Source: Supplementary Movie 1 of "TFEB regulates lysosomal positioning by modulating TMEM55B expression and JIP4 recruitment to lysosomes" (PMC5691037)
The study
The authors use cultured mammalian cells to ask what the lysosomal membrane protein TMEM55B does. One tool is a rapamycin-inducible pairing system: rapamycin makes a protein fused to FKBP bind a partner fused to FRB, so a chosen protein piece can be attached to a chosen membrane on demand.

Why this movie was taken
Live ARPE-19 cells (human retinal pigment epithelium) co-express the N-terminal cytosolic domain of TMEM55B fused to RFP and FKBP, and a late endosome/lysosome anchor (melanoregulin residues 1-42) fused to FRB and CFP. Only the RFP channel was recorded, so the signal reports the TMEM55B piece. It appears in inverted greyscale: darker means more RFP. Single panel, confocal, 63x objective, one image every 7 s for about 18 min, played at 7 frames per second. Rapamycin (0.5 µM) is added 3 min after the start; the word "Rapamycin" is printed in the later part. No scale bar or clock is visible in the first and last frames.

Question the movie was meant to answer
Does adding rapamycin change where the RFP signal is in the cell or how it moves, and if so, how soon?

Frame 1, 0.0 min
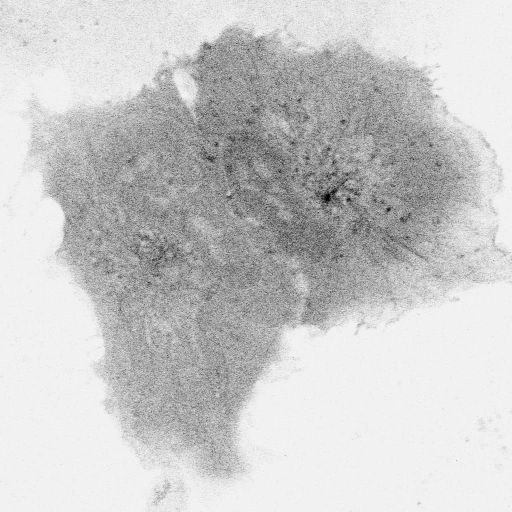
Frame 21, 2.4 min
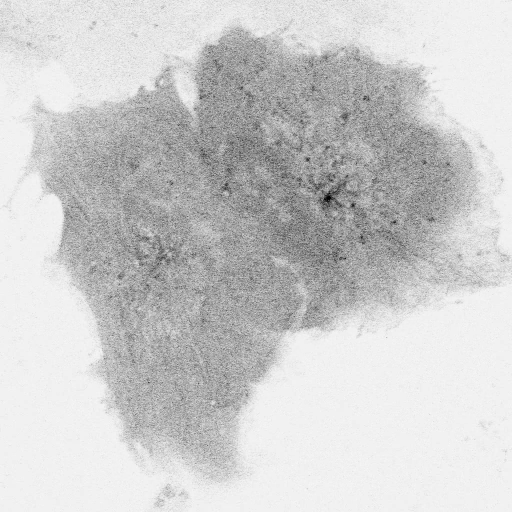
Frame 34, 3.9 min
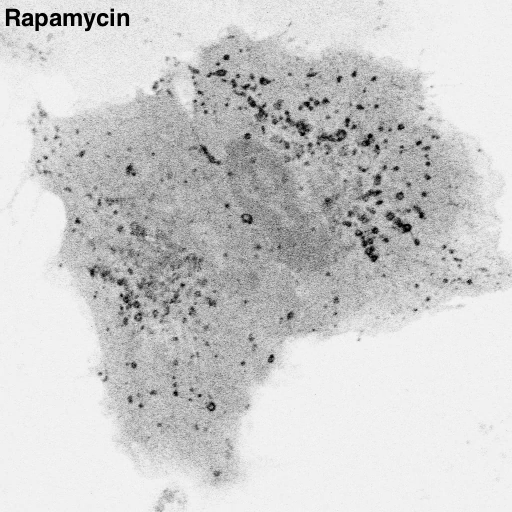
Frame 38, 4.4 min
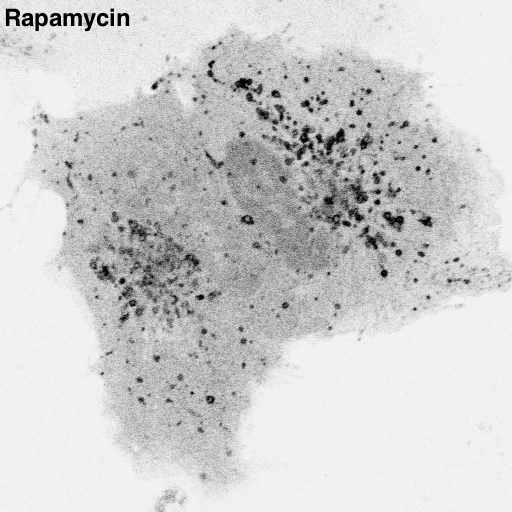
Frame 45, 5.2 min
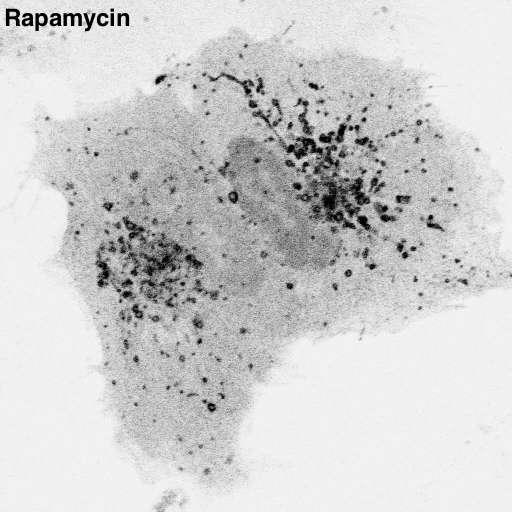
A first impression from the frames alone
A vesicle visible by exclusion before the drug may be the later large ring, giving a pre-drug movement baseline. Seen: a small pale spot with a dark rim or neighbour stays at nearly one place from 0.0 to 2.5 min and darkens there at 3.1–3.5 min. By 3.9 min a large loaded ring lies a short distance along the nuclear edge; by 5.1–5.2 min the ring is back near the original spot. If it is the same object, this vesicle was stationary for about 3 min and began travelling only after loading. The notes treated pre-drug lysosomes as invisible, so negative contrast could recover part of the missing baseline. Identity across 3.5–3.9 min is inferred from the sheets.

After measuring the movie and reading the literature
One pale spot becomes a loaded ring
One vesicle, first seen only as a pale hole beside the nucleus, can be followed through the drug addition as its rim loads with the red protein and it then starts to jump, but two other pale spots behave differently, so this is one case and not a general before-and-after baseline.

No vehicle movie and no lysosome dye are available, so this report can show what one vesicle did, not why.

Before rapamycin the RFP-tagged TMEM55B piece fills the cytosol, so a large vesicle without it should look like a pale hole. The first reader saw such a hole beside the nucleus and guessed that it becomes the later dark ring. It does. The spot is present in every frame from 1 to 31, at least 4.6 noise SD above its surroundings. In successive 7-s frames its rim darkens and its pale centre slides along the nuclear edge to become the ring of frame 34. Frame 32 is the weakest link.

The field itself drifts about 7 px in the first three minutes. Corrected for that, the spot stays within 3.8 px of its mean until frame 31, then steps 6, 10 and 11 px. Its rim is clearly darker from about frame 28, so motion follows loading by about half a minute. Steps over 5 px number 0 of 30 before and 5 of 29 after. The motion is not a simple inward run: the ring returns near its start by frames 44-46 and leaves again, and it pauses for up to 10 frames.

Does this make a general baseline? Two other pale spots could be followed into rings. One, low in the left cell, shifts outward by about 11 px in frames 24-28, as its ring first appears, then runs inward in frames 31-36; its identity across frame 25 is only probable. The other, near the right cell's centre, loads late, at frames 34-36, and stays put for ten more frames. So still-then-moving holds for 1 of 3. A population test also went against a rule: 80 newly appearing puncta step as often one frame after appearance (12%) as five frames after (11%). Pale tracks contain no movers (0 of 12, against 30 of 129 loaded puncta), but that comparison favours slow, central spots.

The paper reports rapid retrograde movement in this movie; Fig. 3 shows fixed cells, and Figs. 2 and 4, the Peer Review File and the movie description give no single-vesicle history. The nearest other paper opened, on RUFY3 and JIP4-dynein, uses the same recruitment trick on mitochondria and tracks lysosomes under knockdown. What is left as new is small: one vesicle followed by negative contrast across loading. A decisive test is a lysosome dye imaged throughout, with vehicle and FKBP-only controls.

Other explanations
1. The ring came from elsewhere: against it, intermediate frames 31-33 and loss of the spot at the old site. About 5%.
2. Coincidence, a pausing vesicle that happened to run at frame 32: for it, pauses of up to 10 frames after loading, another spot that loads and does not move, and no age-dependence of steps in new puncta. Against it, 0 of 30 steps over 5 px before and 5 of 29 after. About 35%.
3. Field drift or refocus: drift of about 7 px and fading in frames 24-26 are real, but drift is nearly finished by frame 27 and cannot give 25 px at frames 32-34. Under 5% for the jump; it explains most of the slow earlier shift.
4. Addition of medium, light, or rapamycin acting without TMEM55B: cannot be excluded without a DMSO movie. About 10%.

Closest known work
PMC5691037 (source; passages opened): same movie, reports retrograde movement after recruitment; no per-vesicle before/after history in the passages read. PMC8938454 (passages opened) is the nearest other paper: FRB-FKBP recruitment of RUFY3, a JIP4-dynein partner, clusters mitochondria, and Lysotracker tracking compares knockdown with control; no vesicle followed across recruitment in those passages. PMC12459091 (passages opened): FKBP-FRB recruitment of RILPL1 clusters mitochondria in a dynein-dependent way, fixed cells. PMC10662051 (abstract only): opposing motors give runs, pauses and reversals. PMC2845799 (abstract only): rapamycin rerouting within seconds. Left as new: one vesicle followed by exclusion before loading and as a ring after it.

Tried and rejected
Loading-to-motion lag: among 80 new puncta first detected in frames 27-31, the share of steps of 5 px or more is 12% one frame after appearance, 11% at five, 19% at seven and 10% at ten: no lag. A stricter linker (50 tracks, 6-px gate) gives 7%, 2%, 12%, 3%. Limits: appearance depends on a threshold, and false links remain.
Population before/after: 0 of 12 pale tracks moved 10 px or more against 30 of 129 loaded puncta in frames 29-53 (null 0.6 of 2.4). Rejected as proof: slow and central spots are favoured. Dark puncta before the drug, whose identity is unknown, gave 1 of 20 (null 0). With an 8-px gate the null itself yields 29 false movers (71 counted), so that version is unusable. In frames 53-60 only 1 of 41 tracks moved 10 px, a shorter window.
Second spot, near (400,213): not clearly visible at frame 25 and reappearing about 8 px away as a faint ring at frame 26, so identity is probable only; frames 1-11 are uncertain and automatic tracking fails after frame 37.
Other long pale tracks, (235,150) and (157,337), did not become clean rings. Phase-correlation drift disagreed between regions; patch matching was used, which also varies (3-10 px by region). No pixel size, so no speeds.

